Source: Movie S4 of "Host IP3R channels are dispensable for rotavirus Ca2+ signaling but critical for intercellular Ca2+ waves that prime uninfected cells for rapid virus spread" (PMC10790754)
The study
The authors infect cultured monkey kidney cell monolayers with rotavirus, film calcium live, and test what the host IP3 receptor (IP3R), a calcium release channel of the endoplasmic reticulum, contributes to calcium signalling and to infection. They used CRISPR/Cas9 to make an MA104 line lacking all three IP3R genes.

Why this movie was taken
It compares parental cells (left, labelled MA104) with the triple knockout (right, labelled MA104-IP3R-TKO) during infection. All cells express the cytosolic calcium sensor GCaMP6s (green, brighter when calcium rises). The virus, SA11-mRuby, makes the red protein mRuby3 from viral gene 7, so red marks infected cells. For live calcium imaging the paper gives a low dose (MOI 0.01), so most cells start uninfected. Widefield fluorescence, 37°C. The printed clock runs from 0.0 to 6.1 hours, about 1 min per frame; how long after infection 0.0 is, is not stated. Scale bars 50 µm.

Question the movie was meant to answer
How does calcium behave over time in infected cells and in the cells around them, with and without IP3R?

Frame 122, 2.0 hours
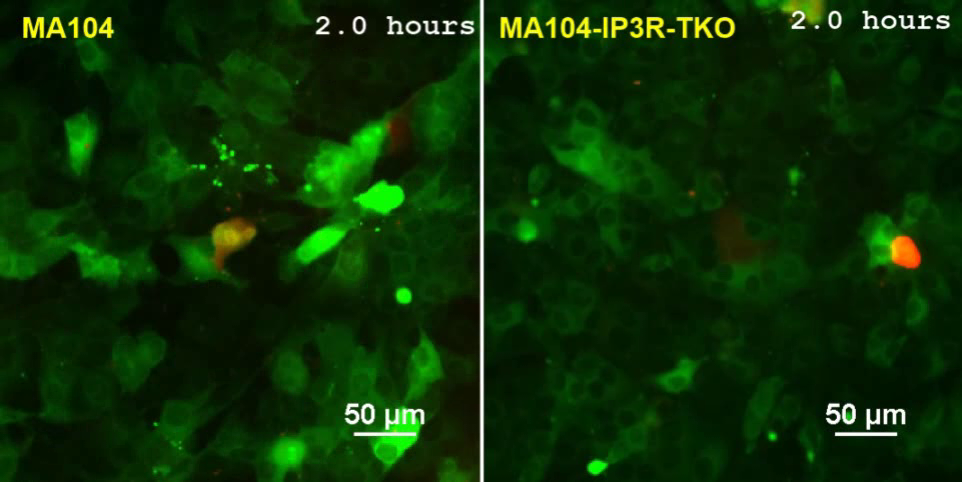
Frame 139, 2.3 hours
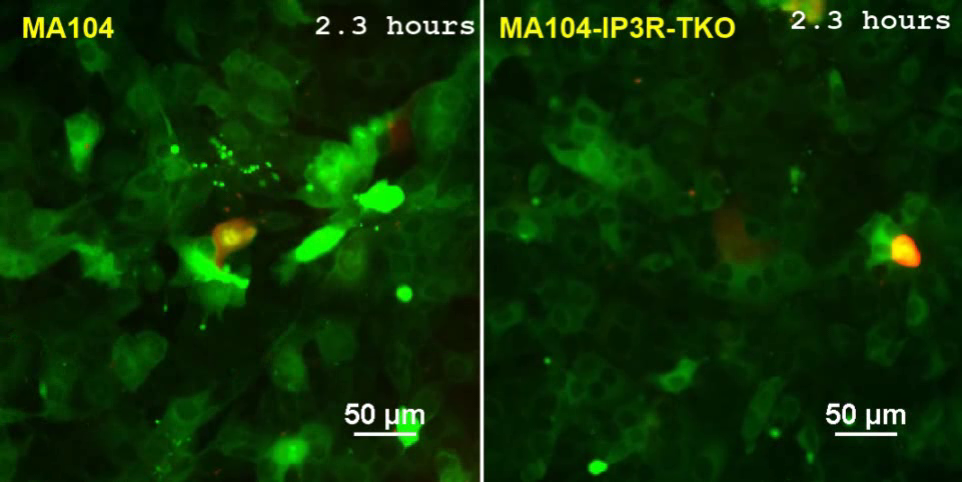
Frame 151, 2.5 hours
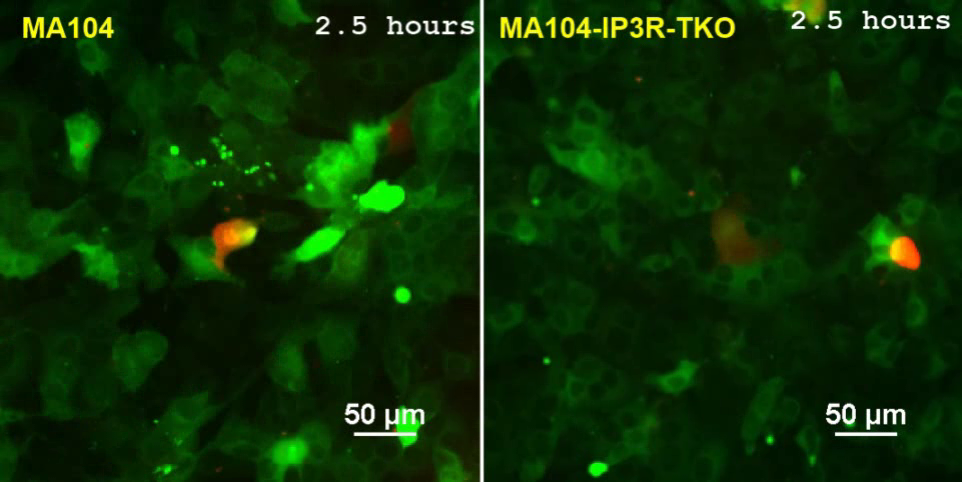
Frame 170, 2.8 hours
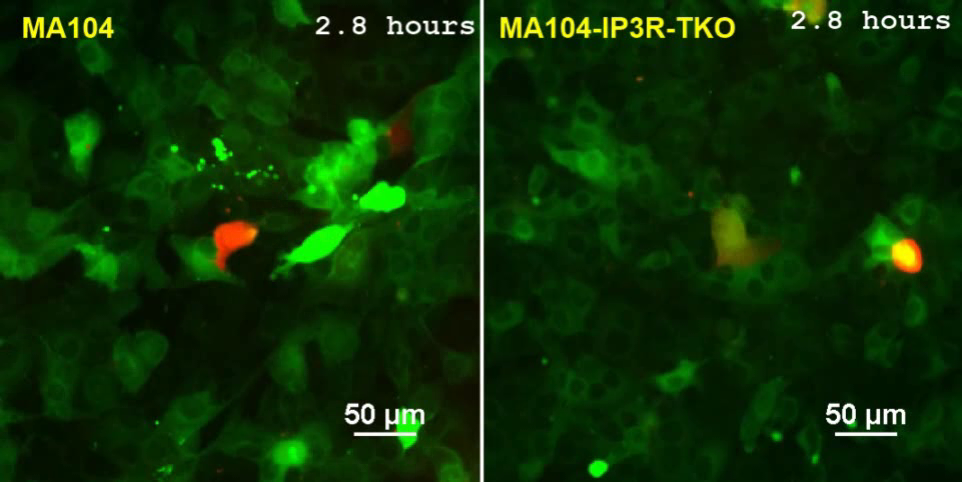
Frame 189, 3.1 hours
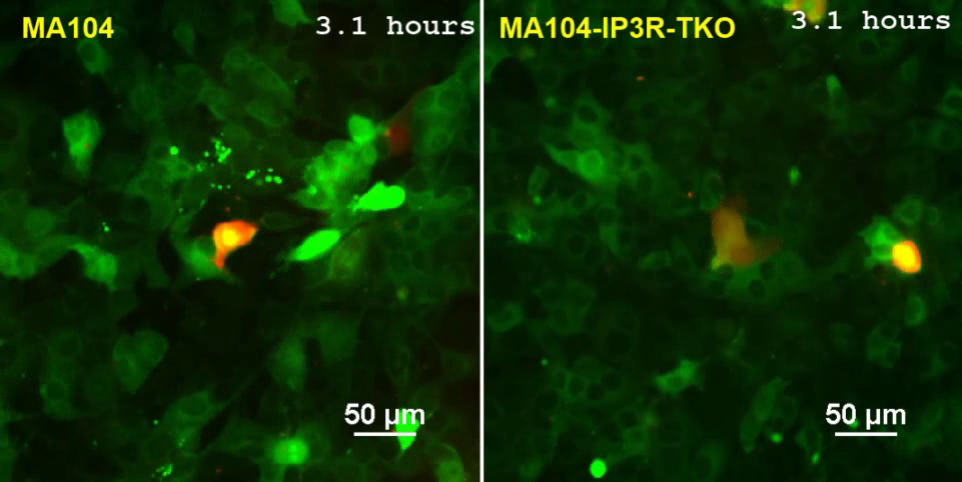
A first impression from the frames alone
A possible third, faintly mRuby-positive parental cell next to the elongated cell that flares on its own. In the close-ups a rounded cell beside the elongated cell carries a mixed mRuby and GCaMP6s tint from about 2 h, clearer by 5.0–5.8 h (frames 301, 326, 351). The notes do not count it as infected. The elongated cell repeatedly flares while the main infected cell is at rest (2.8, 4.5 and just after 5.8 h) and flares first before the 5.8 h wave. A weakly infected cell beside it could be a second ADP source, which would explain the uncertain origins at 2.9 and 3.8 h and change how waves are assigned to one driver. The tint could instead be autofluorescence, bleed-through or out-of-focus mRuby.

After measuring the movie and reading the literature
Faintly red third cell follows neighbours' calcium waves
A third cell in the normal monolayer slowly turns red and is probably infected, but none of its 27 clear calcium peaks came without its neighbour's and it showed no lead at one-minute sampling, so the movie gives no support for it being a second source of the waves.

Rotavirus-infected cells release ADP, and neighbours answer with calcium waves. Here the waves are credited to one bright red cell. The first reader saw a faint red tint in a round cell beside a bright elongated cell that sometimes flares by itself, and asked whether it could be a second driver. Three deciding tests cannot be run on this movie: antigen staining, ADP detection and sampling faster than one minute.

The tint is real. Displayed red climbs from 13 to 36 in six hours, while control areas gain at most 1 count per hour; the gain is 18.7 standard deviations above about 400 patches. It is not green leakage: at 21 green spikes, red does not follow. A gap in red separates it from the main cell, and red covers the cell's centre and rim. I infer infection at about 78%. Its soft red edge and drifting centroid leave room for an out-of-focus cell.

The calcium gives the driver idea no support. All 27 clear peaks of the round cell coincide with an elongated-cell flare, and 27 of 54 elongated flares occur without it. One minute before 49 elongated-cell onsets, the round cell is raised once, as chance predicts. The same test finds the main cell raised 16 times against 7 expected, so it can detect a lead. The round cell's response grows with wave size, as in an uninfected patch. At 3.8 h the left neighbour rises first and the round cell peaks last.

Some measurements go the other way. In 23 of 49 onsets both cells rise within one frame, so their order is unknown. Five tiny bumps occur with the elongated cell quiet, one of them (frame 310) a minute before a neighbour's rise, though nothing is visible there. Of the reader's solo flares, only frame 272 is cleanly solo; at 339 and 355 the main cell shows small rises.

Why the cell is quiet is untested. Its final red is below the level where the main and knockout cells first spiked (29 against 38 and 43), and one Movie S1 cell was silent for 3.8 h before spiking. Another S1 cell spiked at about 8, so there is no fixed threshold.

The source paper neither mentions nor shows this cell in what I read, though its traces show quiet hours before spiking. The group's earlier paper reports basal calcium early, with onset tied to mRuby detection and delayed at low dose. This is one more probable example of that quiet phase. What starts the elongated cell's flares remains open.

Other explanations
1. Second ADP source: about 8%. For: adjacency, real red, frame 310 bump. Against: lead 1 of 49, at chance; candidate 3.5 counts at the one clean solo flare (272), within noise. Survives as a sub-minute lead or calcium-silent ADP release; neither was testable.
2. Out-of-focus red cell or scattered light: about 14%. For: soft edge, drifting centroid. Against: red gap from the main cell; red lies over the cell's own body.
3. GCaMP bleed-through or general background rise: under 3% (21 spikes; five control areas).
4. Autofluorescence or uptake of released red protein: about 5%. Diffuse red including the centre argues against vesicles; not tested otherwise.
5. For the elongated cell's own flares: sensitivity to small releases from the main cell (main leads 16 of 49 against 6.9 expected), or self-excitation of a cell whose calcium signal is always saturated. The one clean solo flare (272) favours the second; cause not shown.

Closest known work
PMC6658527 (opened, passages) is nearest: calcium onset corresponds to mRuby detection, later at low dose; early infection stays at basal calcium. Same: quiet phase, then spikes, variable delay. Left as new: only one faintly red cell that answers waves and shows no clear spikes of its own for about 5 h.
PMC10790754 (source, opened): quiet phase in traces; waves start in infected cells.
PMC11740935 (opened, passages): waves depend on NSP4 viroporin activity and are counted per field; no assignment to single driver cells in the passages read.
PMC11854656 (opened, passages): reporter seen about 8 h after infection; second-round infection needs extracellular protease.
PMC7891116 (search result only): commentary on the 2020 Science paper, which the search did not return and I did not read.

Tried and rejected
Bleed-through (21 spikes): rejected. Scatter from the main cell: not supported by the line profile; defocus not excluded (soft edge, centroid drift). Lead test: candidate 1 of 49, at chance; the positive control worked (main 16 of 49). Red threshold for spiking: rejected as a rule by an S1 cell at about 8, and S1 display scaling may differ. Red-update step test: inconclusive in the candidate. Upper-right red cell as driver: no green spikes, but it looks nearly GCaMP-free, so untestable. Onset windows of a check overlapped; counts come from checks. My first draft said the candidate never rises alone and called 339 and 355 fully quiet in the main cell; both were too strong and are corrected.

